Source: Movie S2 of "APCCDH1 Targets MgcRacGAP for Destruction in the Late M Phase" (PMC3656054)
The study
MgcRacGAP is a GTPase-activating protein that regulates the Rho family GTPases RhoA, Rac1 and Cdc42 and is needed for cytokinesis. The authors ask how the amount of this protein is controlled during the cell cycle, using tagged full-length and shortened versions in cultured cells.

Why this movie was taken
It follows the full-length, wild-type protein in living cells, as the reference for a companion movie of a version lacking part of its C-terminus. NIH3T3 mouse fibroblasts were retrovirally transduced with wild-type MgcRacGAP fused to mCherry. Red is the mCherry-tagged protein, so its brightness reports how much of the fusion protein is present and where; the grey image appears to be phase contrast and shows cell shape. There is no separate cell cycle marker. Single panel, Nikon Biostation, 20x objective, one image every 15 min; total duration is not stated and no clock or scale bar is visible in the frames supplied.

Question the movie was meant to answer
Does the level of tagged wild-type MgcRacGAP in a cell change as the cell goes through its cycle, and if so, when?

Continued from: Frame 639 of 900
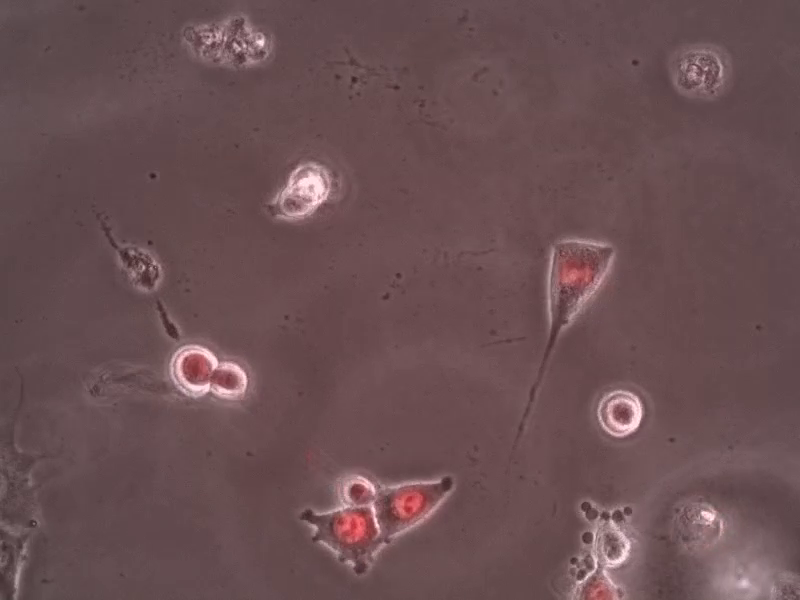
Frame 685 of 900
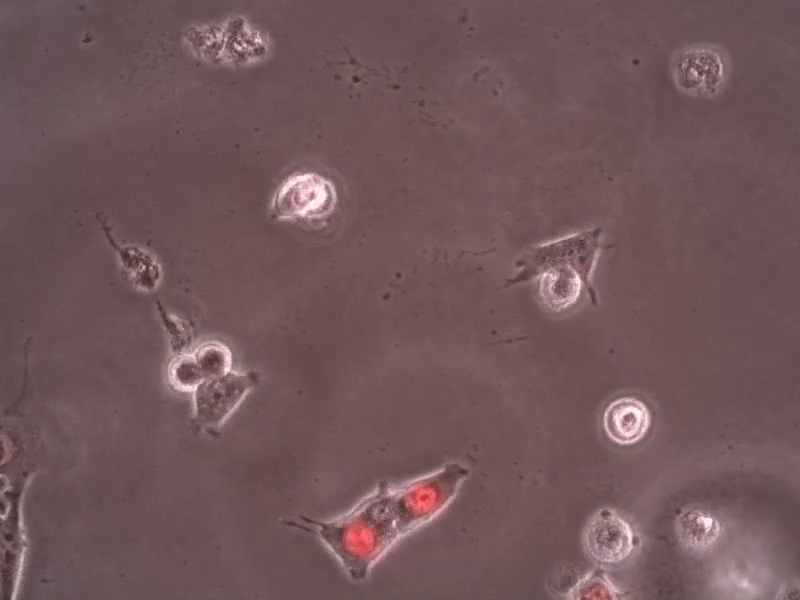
The right-hand migrating fibroblast now probably completes a full cycle of MgcRacGAP loss, refilling and loss again. It pulls in its tail and rounds up with the fusion dispersed through the cell, as after nuclear envelope breakdown, then becomes highly refractile and loses nearly all signal within about an hour. It resolves into one spread, fusion-free body and one still-round body, probably two daughters, although no furrow is clear.

The left round cell, about an hour and a half after it rounded, becomes two lobes that lose most of their fusion, so its rounding was probably mitotic. Neither lobe has respread yet. It is the sister of the migrating fibroblast: both came from the middle chain cell about 16 hours earlier, and although they have long been far apart, they now divide at nearly the same time. A shared inherited timing is more likely here than a local signal.

The chain fibroblast's daughters finish the loss they had only begun. The one docked on the cluster pair keeps some fusion while round, then flattens between two nuclei that stay bright, with almost none of its own. Its sister also spreads and empties. Those equally flat, bright interphase neighbours argue against thinning or bleaching, so degradation in early G1 remains the best explanation.

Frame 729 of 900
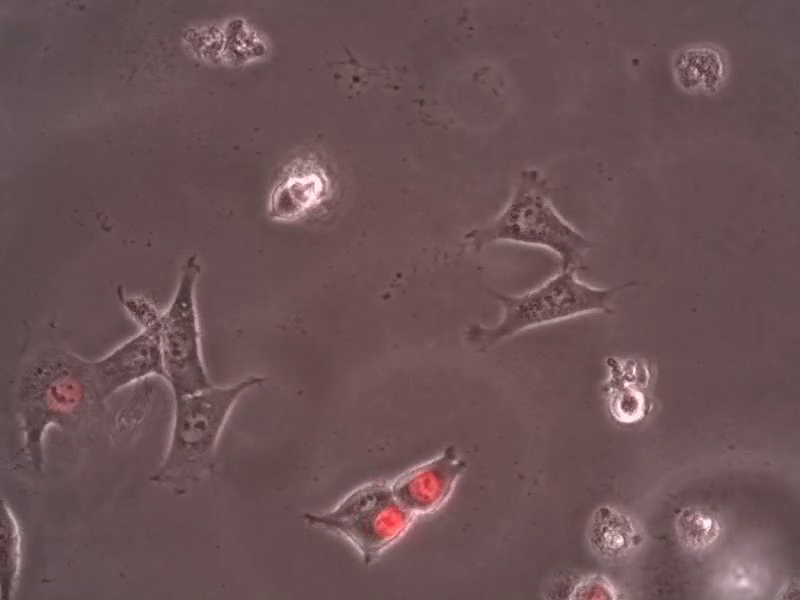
The two cells left unresolved last time now prove to have divided, and their progeny complete the loss of MgcRacGAP-mCherry. The right-hand migrating fibroblast's still-round daughter flattens quickly beside its sister; both then elongate and polarise while staying in contact at one point. The two lobes of the left round cell also spread promptly, confirming that its long rounding ended in mitosis. None of these four spread, healthy cells shows a clear nuclear signal, and none visibly refills by the end, as expected in early G1.

A flat fibroblast crawls in from the left and touches the left daughters with its nucleus still moderately labelled, and the cluster's interphase pair stays bright around the fusion-free daughter docked on it. Flattening, contact or bleaching therefore cannot readily explain the loss; regulated degradation remains likeliest.

The refractile cell at right splits into unequal lobes, then blebs into fragments without spreading, so it is probably dying, perhaps after a failed division. The upper fibroblast remains refractile, its fate unresolved.

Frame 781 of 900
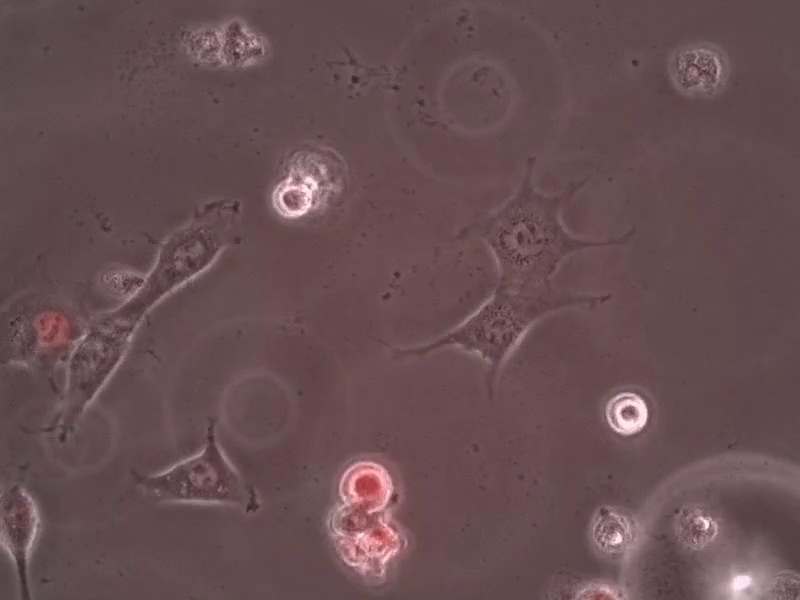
The cluster's two sisters, which refilled side by side after their shared division, now probably enter mitosis one after the other at peak MgcRacGAP-mCherry. The lower nucleus stays sharply labelled until that cell abruptly becomes a sphere with the fusion spread through it, as expected after nuclear envelope breakdown. It then blebs into ragged lobes while its sister rounds in the same way. Their close timing fits a shared birth. The blebbing cell still holds fusion patches, so any loss has yet to come, and respreading daughters must still exclude death.

The right-hand sisters and the left daughters crawl and stretch while flat, with no convincing refill; one left cell draws out a thin link and breaks free with at most a trace in its nucleus. They probably remain in early G1. The labelled left fibroblast beside them keeps its moderate nuclear pool.

One correction: the refractile cell at right pulls in or sheds its blebs and becomes one smooth sphere, so its death is less certain.

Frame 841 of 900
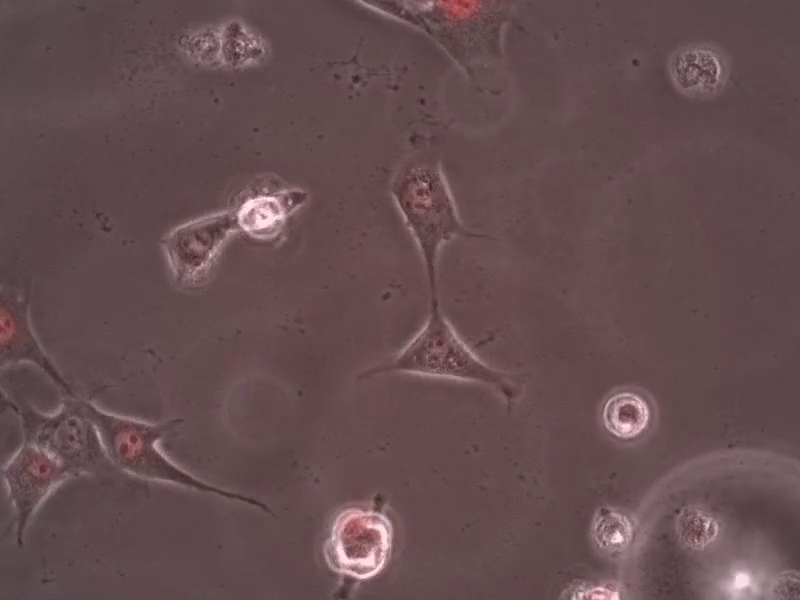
The cycle reaches both its emptying and refilling phases in different cells. The two cluster sisters probably finish dividing nearly together: both bleb, the mass resolves into about four lobes, and these pack into a refractile clump that sends out short, pointed processes. MgcRacGAP-mCherry persists through the blebbing but then dims, with patches remaining. This fits loss starting around mitotic exit, though crowding and halos hide how many daughters there are, and none has flattened yet to exclude death.

Meanwhile, the triangular left fibroblast rebuilds its pool. Its nucleus goes from a trace to clear labelling with distinct nucleoli while the cell elongates and crawls, and the left-edge spindle cell rises more modestly. The fusion-poor cell now touching both stays empty, so contact does not set the level; refilling more likely follows each cell's own progress from G1. The upper right-hand sister shows at most a faint late refill.

The bright nucleus at the top arrives with a migrating fibroblast, so it is not new accumulation. The refractile right cell stays round.

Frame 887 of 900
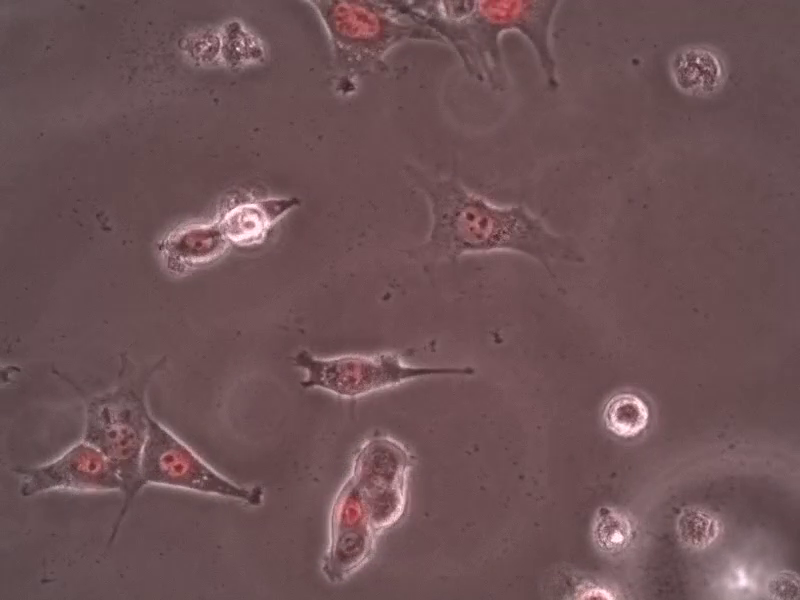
The right-hand sisters now refill with MgcRacGAP-mCherry, completing a full course of loss, low early G1 and recovery. After their thin link breaks and they migrate apart, both nuclei gain signal around dark nucleoli. The upper sister is the better evidence: its nucleus is clearly labelled while the cell is flat and spread. The lower one narrows into a spindle, which may sharpen its rise.

The cluster clump loosens and elongates into about four bodies, making death of the dividing sisters less likely. Most hold little fusion, but one keeps a compact, bright nucleus. This is more likely the earlier docked daughter after refilling than a new daughter still clearing the protein: its level does not fall through the interval while the rest of the clump empties, and the docked cell's own sister, the triangular cell at left, has refilled by now to a similar level. It cannot be traced through the clump, so this remains a guess.

At left, the fusion-poor cell stays far dimmer than the two labelled neighbours it touches. The flat cell beside the upper-left refractile one rounds up, then re-elongates without dividing, its nuclear fusion modest. The second bright cell at the top has migrated in.

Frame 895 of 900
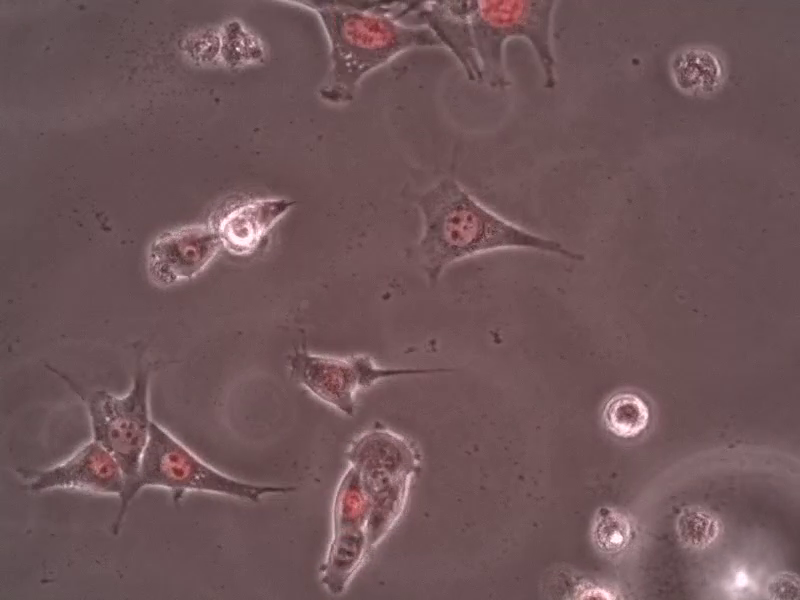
The cluster's probable daughters are settling back onto the substrate as they leave mitosis, with little MgcRacGAP-mCherry. The upper part of the clump flattens, loses much of its halo and puts out a ruffled edge, making death still less likely. Now that it is less refractile, nuclear detail shows there with hardly any fusion, which strengthens the case for removal around mitotic exit. The one bright nucleus stays unchanged in its narrow cell, which again suits the refilled docked cell better than a late-clearing daughter, without proving it.

The refilled right-hand sisters keep their pools while changing shape. The upper one stays flat and polarises around a single tail, its nucleus clearly labelled around dark nucleoli; the lower one shortens and broadens without losing its nuclear signal, so narrowing alone did not create its rise. At left, the fusion-poor cell remains dimmer than its touching neighbours, with faint nuclear label at most. No new division or clear change in level occurs in this short interval, which is a single 15-minute step.

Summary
MgcRacGAP-mCherry follows a repeating course in these fibroblasts. It builds up in the interphase nucleus, is released into the cell around mitosis, persists into division, then largely disappears as daughters leave mitosis and re-enter interphase. The brightest fibroblast rounds by frame 107, divides around 145–159, and leaves two spread daughters with only a trace by 189; the upper begins to refill by 265 and the lower soon after. The lower daughter divides again at 617. A second pair, low at 265, refills by 467, and both sisters divide around 655–669. The right-hand one's daughters stay low at 729 and are refilled by 887. Cluster sisters at 781–895 broadly repeat the pattern. Each 15-minute image is held for seven or eight movie frames, so the movie covers about 30 hours and the traceable cells divide 14.5–17 hours after birth. Several other cells round and die, losing fusion by rupture. One stays round for some 18 hours without dividing and loses its fusion slowly.

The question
Yes, the level changes. It rises through interphase and peaks before or at mitosis. In the brightest cell the summed signal is steady through rounding and blebbing, falls below half in both daughters combined within about 45 minutes of blebbing, and is nearly gone an hour later. So loss starts during mitotic exit and finishes in early G1. It stays low until about 3.5–6.5 hours after birth. At 685, a flat, emptied daughter lies between equally flat, bright nuclei, arguing against bleaching or thinning; 887–895 show refilling in flat cells.

The companion movies agree. With cell cycle probes (Movie S1), nuclei positive for the G1 probe hCdt1 hold almost no tagged MgcRacGAP, while geminin-positive nuclei are bright. In Movie S3, a version lacking residues 537–632 keeps its total signal as two cells become four, so that region is needed for the loss. Degradation with continuing viral-promoter synthesis is therefore the best explanation. This movie alone does not show degradation, and phase halos and slow mCherry maturation blur the timing. The partner exchange factor Ect2 is similarly degraded after mitosis by APC/C-Cdh1 (PMC3158779), a plausible but untested route here.

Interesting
1. Sisters keep time with each other: the middle chain cell's daughters divide within about 15–30 minutes of each other though far apart (655–669), the cluster sisters round about 30 minutes apart (781), and the first pair about 1.5 hours apart. Inherited cell cycle regulators could set the pace, although the level of refilling differs widely between families. Moderately sure, from three pairs; track many sisters with a FUCCI reporter and compare them with unrelated cells.

2. Interphase fusion stays nuclear and outside probable nucleoli, spreading only when cells round (467, 617, 781). Nuclear storage might keep this GAP from cortical Rho GTPases until mitosis. The localisation is clear, its function a guess; mutate the nuclear localisation signal and image RhoA and Rac1 biosensors.

3. Dividing cells bleb violently (145, 781), and many rounded cells linger or die. Excess MgcRacGAP could disturb cortical contraction or cytokinesis, but poor adhesion, viral stress or phototoxicity could explain it, and late-mitotic blebbing is common. Low confidence; compare mCherry-only, untransduced and endogenously tagged cells, and relate fusion level to outcome.

